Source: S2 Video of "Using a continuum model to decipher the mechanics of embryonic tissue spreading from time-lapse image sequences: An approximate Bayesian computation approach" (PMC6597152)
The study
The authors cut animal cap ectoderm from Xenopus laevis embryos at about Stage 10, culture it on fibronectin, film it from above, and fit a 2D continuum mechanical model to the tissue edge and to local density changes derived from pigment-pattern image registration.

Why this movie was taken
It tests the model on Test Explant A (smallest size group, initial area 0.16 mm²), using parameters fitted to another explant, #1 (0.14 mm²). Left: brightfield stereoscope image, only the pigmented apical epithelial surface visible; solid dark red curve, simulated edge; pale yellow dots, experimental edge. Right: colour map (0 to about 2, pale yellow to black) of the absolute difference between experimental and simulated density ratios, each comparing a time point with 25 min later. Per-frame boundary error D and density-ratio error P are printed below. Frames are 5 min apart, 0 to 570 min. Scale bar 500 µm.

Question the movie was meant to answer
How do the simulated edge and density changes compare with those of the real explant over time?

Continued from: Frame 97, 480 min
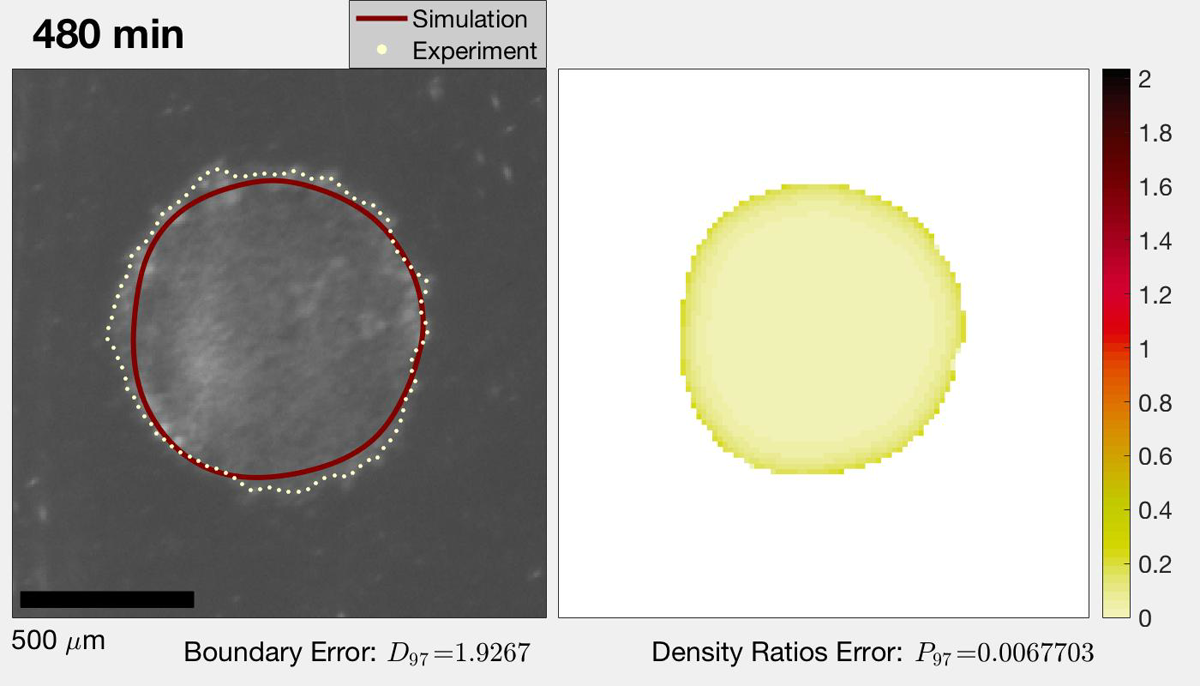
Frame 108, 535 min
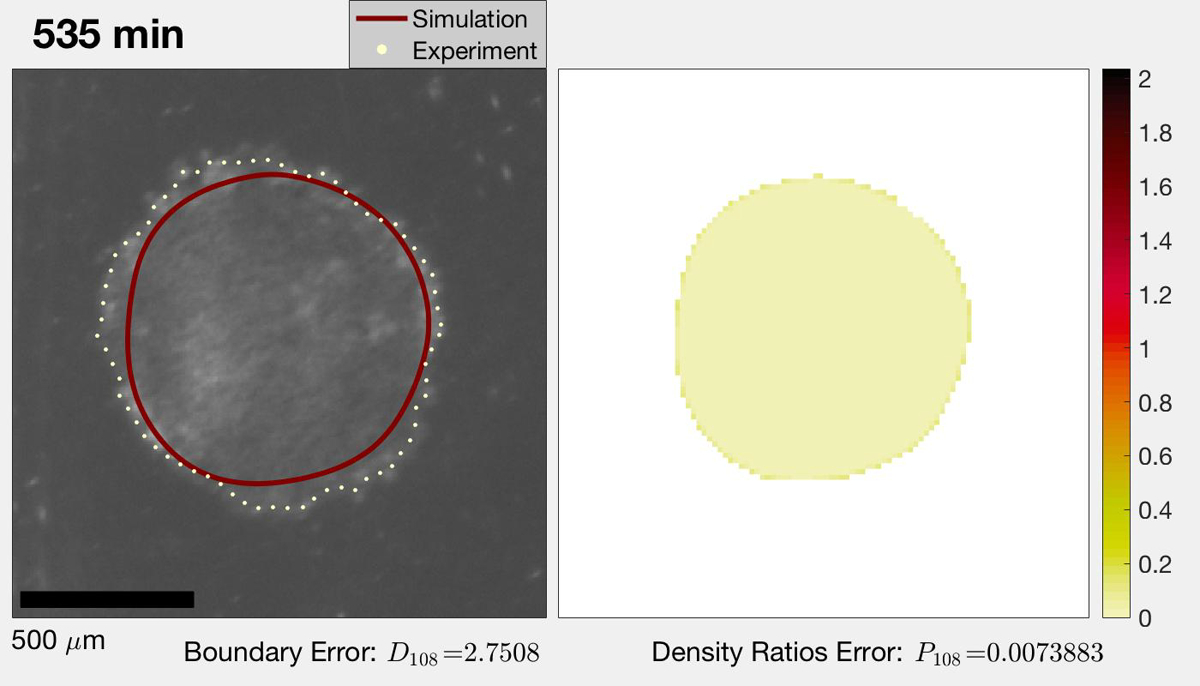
The sheet keeps spreading faster than the model allows, but the first lobe fails and snaps back. Between 510 and 515 min its margin, together with the stretch toward the second lobe, retracts by about 40 µm. The ground it covered darkens to near background, so the tissue itself has withdrawn. By 535 min about half of that distance is recovered. Marginal cells probably lost their grip and were pulled in by sheet tension, as in the second lobe before, which makes such slips a recurring feature of far-advanced margins here.

Elsewhere the sheet advances: the margins opposite the first lobe and at the second lobe by about 40 to 45 µm, the flank opposite the second lobe by about 35 µm, and the formerly concave stretch by about 30 µm, putting it just ahead of the model. The area grows by about 14%, the simulation's by 8%, and the pigment pattern inside by about 16%. The epithelium is therefore expanding together with the ragged, lighter border and is not being left behind by it. Sustained or rising traction, or a sheet that resists stretch less, would each explain why fixed parameters fall behind.

Boundary error climbs from 1.93 to 2.75, dipping only with the retraction. The rim mismatch fades from 505 to about 525 min, roughly the length of the 25-min comparison, which may reflect an abrupt change in analysis at the edge. P rises slightly to 0.0074 meanwhile, so it does not follow the mapped rim.

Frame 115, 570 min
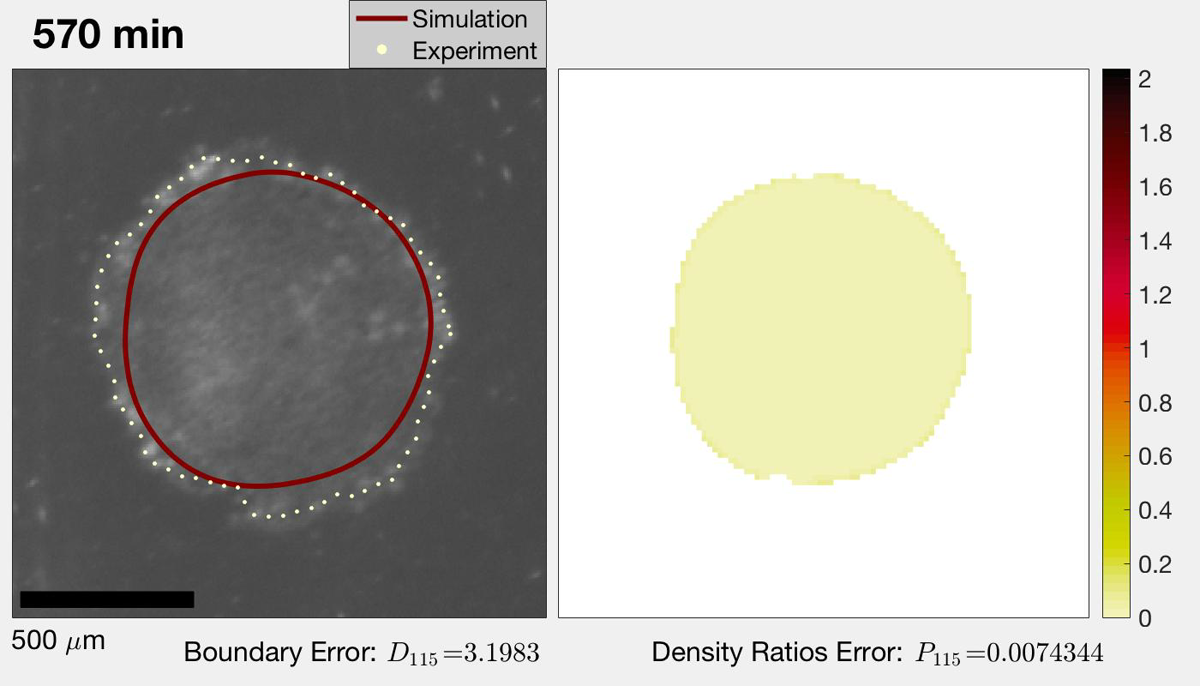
The sheet is still spreading at the end of the movie, with no sign of a plateau. Over these 35 minutes its traced area grows by about 6% and its pigment pattern by 8 to 9%, against 3% for the simulation. The whole sheet is thus still thinning and stretching, epithelium included. The margin opposite the first lobe advances about 20 µm and now leads the model by about 80 µm. The flank opposite the second lobe gains nearly as much and leads by a similar distance. The second-lobe margin advances 15 to 20 µm, and most of the formerly concave stretch has moved 20 to 30 µm ahead of the model. The first lobe has regained little since its retraction and leads by only about 13 µm.

The lighter border becomes more ragged and clumped. Marginal cells are probably still crawling or being pushed outward, but single cells and their layer are not resolved. Faint tissue lies outside the traced edge in places, so the traced area somewhat understates the spread.

Boundary error climbs to 2.99 by 550 min, pauses, then jumps to 3.20 in the last 5 minutes. Density error stays near 0.0074, although the pigment expands more than twice as fast as the simulated area. Explant #1's parameters underpredict late spreading at the margin and probably inside too: the explant is about 1.0 mm across, the simulation about 0.90 mm.

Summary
Animal cap ectoderm spreads here as one cohesive sheet, widening from about 0.5 to 1.0 mm by 570 min and roughly quadrupling its area. The pigment pattern expands in step with the outline throughout, so the epithelium stretches as a whole. Other work attributes such thinning to flattening superficial cells and deep-cell intercalation (PMC4865533), neither resolved here. The pigment pales and disperses in the first half.

The margin behaves as separate sectors. Two lobes lead by 150 min, while the margin opposite the first lobe stalls and still trails by 40 to 50 µm at 225 min before catching up. The lobes then fail: the second snaps back by about 50 µm at 285–290 min and in part again at 460–465 min, the first by about 40 µm at 510–515 min. Each retraction takes one 5-minute step, uncovers the substrate, and is followed by renewed spreading, which is only partial in the first lobe. From about 410 min the tissue outruns the model on most sides and is still spreading at the end.

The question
The movie answers this partly. The simulated edge captures overall spreading to about 345 min (D = 1.35, helped by the second lobe's retraction) but misses the lobes, stalls and retractions. It then underpredicts spreading: D rises from 1.93 at 480 min to 3.20 at 570 min, when the simulation is only about 0.90 mm across.

The printed density error stays low (P at or below 0.018) and mapped mismatch lies mostly at the rim, but this is a weak test. Fourfold spreading implies only about 6% average thinning per 25 min, P does not follow the mapped rim, and the map omits tissue beyond the simulated edge. In the last 35 min the pigment pattern expands 8 to 9% while the simulated area expands 3%. Unless the simulated centre expands faster than its outline, interior thinning is underpredicted too.

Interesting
1. Spreading slows, then speeds up again: about 0.6 µm/min in radius during the first 75 min, 0.35 to 0.4 until 285 min, and about 0.5 after 290 min, while the simulation keeps slowing from about 0.34 at 75–150 min to below 0.3. The tissue may relax stress or raise its traction as it thins. Fairly sure of the rates, not of the cause. Traction force microscopy with laser cuts at early and late times would distinguish these.

2. Advanced lobes snap back within 5 minutes. Adhesion failing under sheet tension and active contraction are both possible; mesoderm explants show sudden contractions that Rho-kinase inhibition abolishes (PMC7815211). The retractions are clear, their cause unknown. Labelled integrin and myosin, with acute Rho-kinase inhibition, could test this.

3. The margin that stalled at 225 min leads by about 80 µm at 570 min, while the first lobe leads by only about 13 µm. Adhesion may mature late, or cutting damage may heal. The reversal is clear, its cause unknown. Deliberately varied cuts with labelled adhesions could test this, and confocal imaging of separately labelled layers would show which cells lead.

